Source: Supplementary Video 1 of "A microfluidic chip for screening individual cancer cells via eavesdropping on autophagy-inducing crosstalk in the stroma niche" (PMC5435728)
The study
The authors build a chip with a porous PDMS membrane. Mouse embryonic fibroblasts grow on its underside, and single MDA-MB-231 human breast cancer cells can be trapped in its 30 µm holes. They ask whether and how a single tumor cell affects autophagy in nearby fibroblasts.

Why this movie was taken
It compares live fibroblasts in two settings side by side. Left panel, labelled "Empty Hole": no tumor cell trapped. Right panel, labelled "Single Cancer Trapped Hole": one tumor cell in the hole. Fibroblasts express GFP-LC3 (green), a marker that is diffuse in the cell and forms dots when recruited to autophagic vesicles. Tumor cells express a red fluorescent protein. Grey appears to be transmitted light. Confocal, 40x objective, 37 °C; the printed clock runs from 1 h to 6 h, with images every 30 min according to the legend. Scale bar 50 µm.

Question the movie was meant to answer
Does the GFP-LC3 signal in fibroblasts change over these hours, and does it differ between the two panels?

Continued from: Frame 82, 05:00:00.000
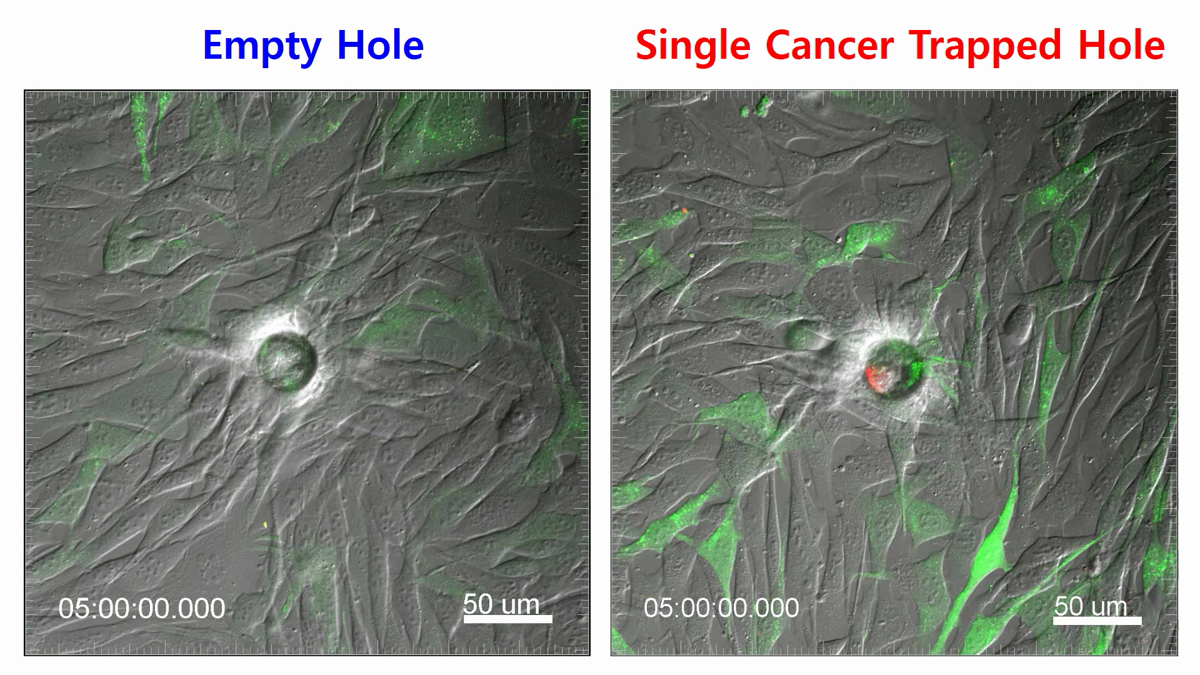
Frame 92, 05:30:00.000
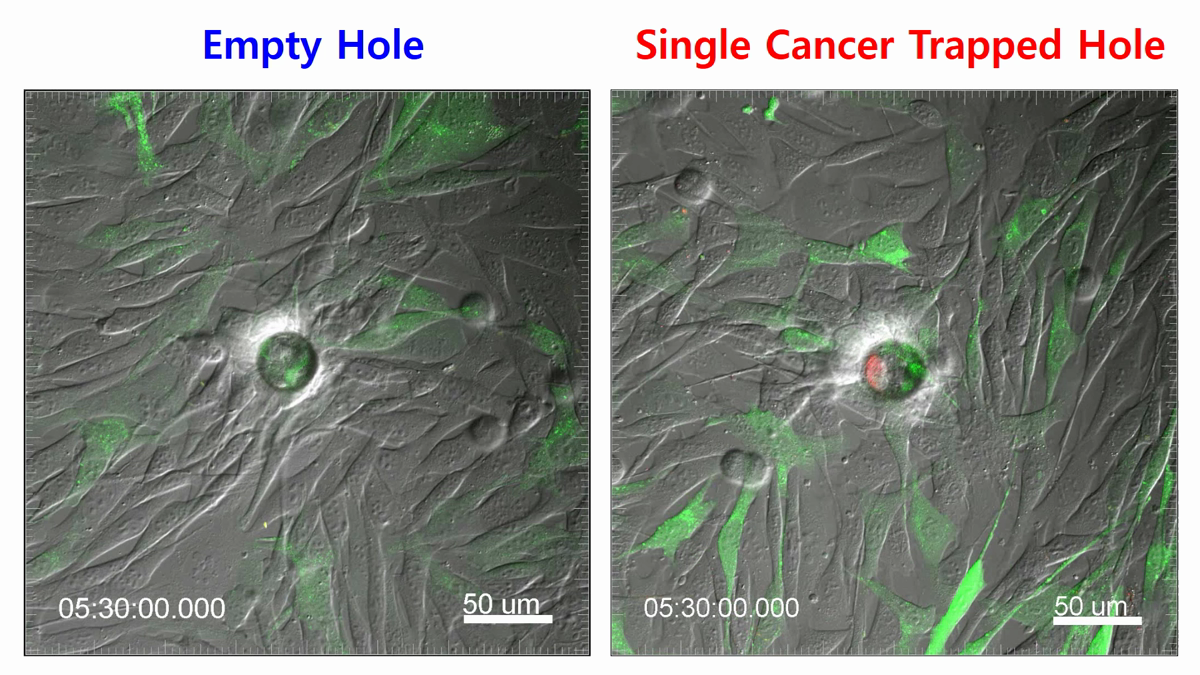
The fibroblast at the occupied hole has withdrawn most of the branched processes it had over the rim, leaving a short remnant, while its GFP-LC3 inside now forms broader clumps along the wall. It is probably drawing itself into the hole, though some processes may only have left focus. The tumor cell's reporter stays on the opposite wall, still separated by a gap. GFP-LC3 also brightens inside the empty hole, so fibroblasts probably enter holes without a tumor cell.

The rounded fibroblast on the occupied hole's flank has respread into a brighter, dotted oval, making lasting detachment unlikely. The dots could mean more autophagosomes or simply a return to focus. The distant bright spindle cell has moved its body away from the hole, trailing a thin tail; its signal remains diffuse.

In the empty-hole layer, fibroblasts away from the hole brighten and their visible dots roughly double, so a tumor cell is not needed for a dotted pattern. Fine cell detail is now nearly as sharp as at the start, so regained focus could explain part of this. Cells within about 55 µm of the empty hole do not share the gain. New round cells appear in both layers, including a pair near the trapped cell, probably dividing.

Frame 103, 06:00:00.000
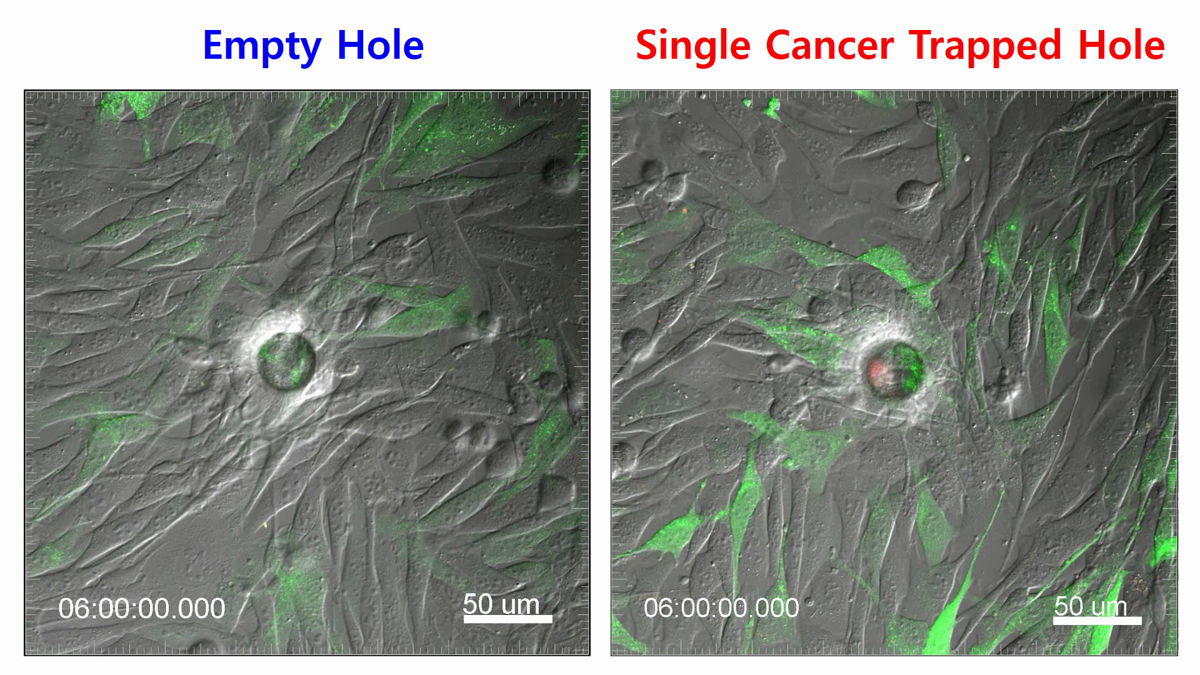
Fibroblasts closest to the trapped cell end the movie clearly dotted. The flank cell has spread from its oval into a broader sheet with more visible dots; since thinning should uncrowd vesicles, this favours real autophagosomes over a thickness effect, though the flank only regains its 3.5 h level. The cell above has stretched toward the rim and also carries dots, as do fibroblasts farther away. Fine cell detail is about as sharp as at 1 h, and dots within about 55 µm of the tumor cell have risen from 16 to 39, so focus alone explains this poorly. Local control remains unproven, and more formation and slower clearance would look alike without a lysosomal block.

Inside the hole, GFP-LC3 gathers along the wall and the remnant outside has almost gone, consistent with the fibroblast drawing in, but a faint dotted sheet now lies beside the rim, so part of a fibroblast may still be outside. The tumor cell's reporter is dimmer and smaller, probably from reshaping or depth; contact is still unresolved.

Around the empty hole, one flank fibroblast becomes broader and brighter but mostly diffuse, and distant cells stay dotted. Clear signal covers only about 3% of the area within 55 µm, against 25% around the tumor cell, so the layers differ most close to the holes. The round pair near the trapped cell has gone, probably respread daughters, and new round cells appear in both layers.

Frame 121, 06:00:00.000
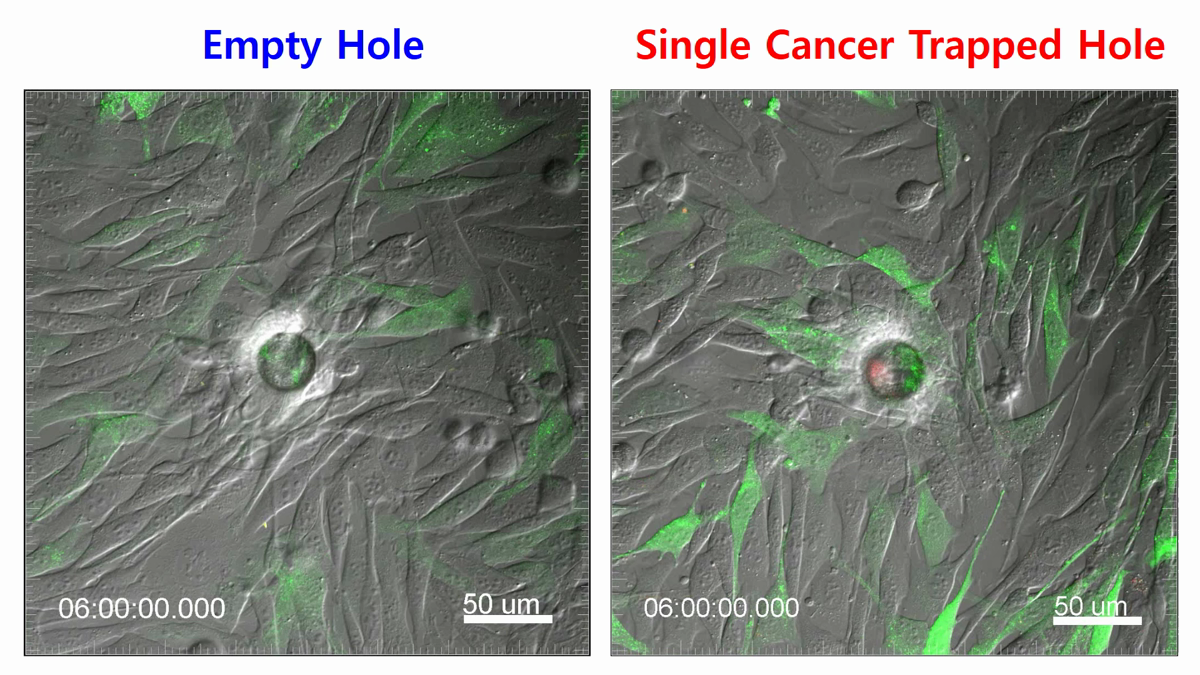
Neither fibroblast layer changes here: the clock still reads 6 h and every cell, GFP-LC3 dot and tumor-cell outline matches the previous frame, so this is the last time point held on screen rather than evidence that autophagy has reached a plateau.

The end state therefore stands as described. Fibroblasts near the trapped tumor cell carry many GFP-LC3 dots, but so do some farther from it and several distant cells in the empty-hole layer. Across the movie, signal in the empty-hole layer fell to a low at about 3 h and then returned in distant cells by 5.5 to 6 h, but not beside the hole. Fibroblasts around the tumor cell kept or gained signal overall, with a dip beside it at 4.5 to 5 h. That is compatible with a tumor-cell effect on autophagy, but uneven reporter expression, focus and cell movement or shape could produce much of the difference. Testing it would need dot counts per cell against distance from the hole, repeated over many holes, and a lysosomal block to separate autophagosome formation from slower clearance.

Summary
Mouse fibroblasts form a motile, dividing layer beneath a porous membrane, beside either an empty hole or one holding a breast cancer cell. In autophagy generally, LC3 moves from cytosol onto forming autophagosomes, so GFP-LC3 dots reflect formation minus lysosomal clearance.

At 1 h both layers show mostly diffuse signal with fine dots and very uneven brightness. By 1.5 h labelled cells around the empty hole dim, reaching a low at about 3 h; distant cells brighten again from 4.5 h and are clearly dotted by 5.5–6 h, but cells beside the hole stay dim. In the occupied layer, dots become clearer at 1.5 h, near and far. Signal beside the tumor cell peaks at about 3 h, dips at 4.5–5 h as cells round, thin or move, and returns with many dots by 6 h.

The tumor cell's reporter becomes conspicuous by 2 h, then shifts along the wall and changes shape. Opposite it, GFP-LC3 gathers, probably in a fibroblast that extends branched processes over the rim at 5 h and withdraws most by 5.5 h. Rounding and probable divisions occur in both layers.

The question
Partly. GFP-LC3 signal changes in both panels, and the panels differ, most clearly close to the holes. Within about 55 µm, clear signal covers a similar area at 1 h (about 15% empty, 16% occupied); it stays below 10% beside the empty hole from 1.5 h and ends at about 3%, against 25% around the tumor cell. Visible dots there go from 16 to 39 beside the tumor cell but stay at three or fewer beside the empty hole. Farther than about 100 µm, dots rise in both layers, so dots alone do not mark a tumor-cell effect. The empty-hole layer loses and regains fine cell detail in step with its dots, so focus explains part of its time course; detail is similarly sharp at 1 and 6 h in both layers, which makes those end points the fairest comparison. With one hole per condition, few labelled cells and cells moving in and out, the movie fits a tumor-cell effect but cannot establish it or show altered autophagic flux.

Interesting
1. Fibroblasts probably enter the holes. GFP-LC3 reappears inside the empty hole at 3.5 h, as a cell edge crosses its mouth, and stays to 6 h; branched processes cross the occupied rim at 5 h. This could mean fibroblasts explore pore edges, allowing contact as well as secreted signalling. Moderately sure for both. Test with a membrane dye, z-stacks and many holes.

2. Dot visibility seems tied to cell shape. On the occupied hole's flank, visible dots fall from about 20 at 3.5 h to almost none by 5 h while a cell is rounded, then return to about 20 as it respreads. Rounding may hide or move vesicles out of focus, or adhesion may influence autophagy. Low to moderate confidence. Test with 3D dot counts, cell volume, micropatterned shapes and a lysosomal block.

3. The tumor cell's neighbours move and reshape within hours, so each fibroblast's exposure may be brief. Responding cells could carry a response away, which might explain some distant dots, although distant dots also rise without a tumor cell. Movement is clear; a carried response is speculative. Test by tracking nuclei and relating each cell's dots to its distance history.

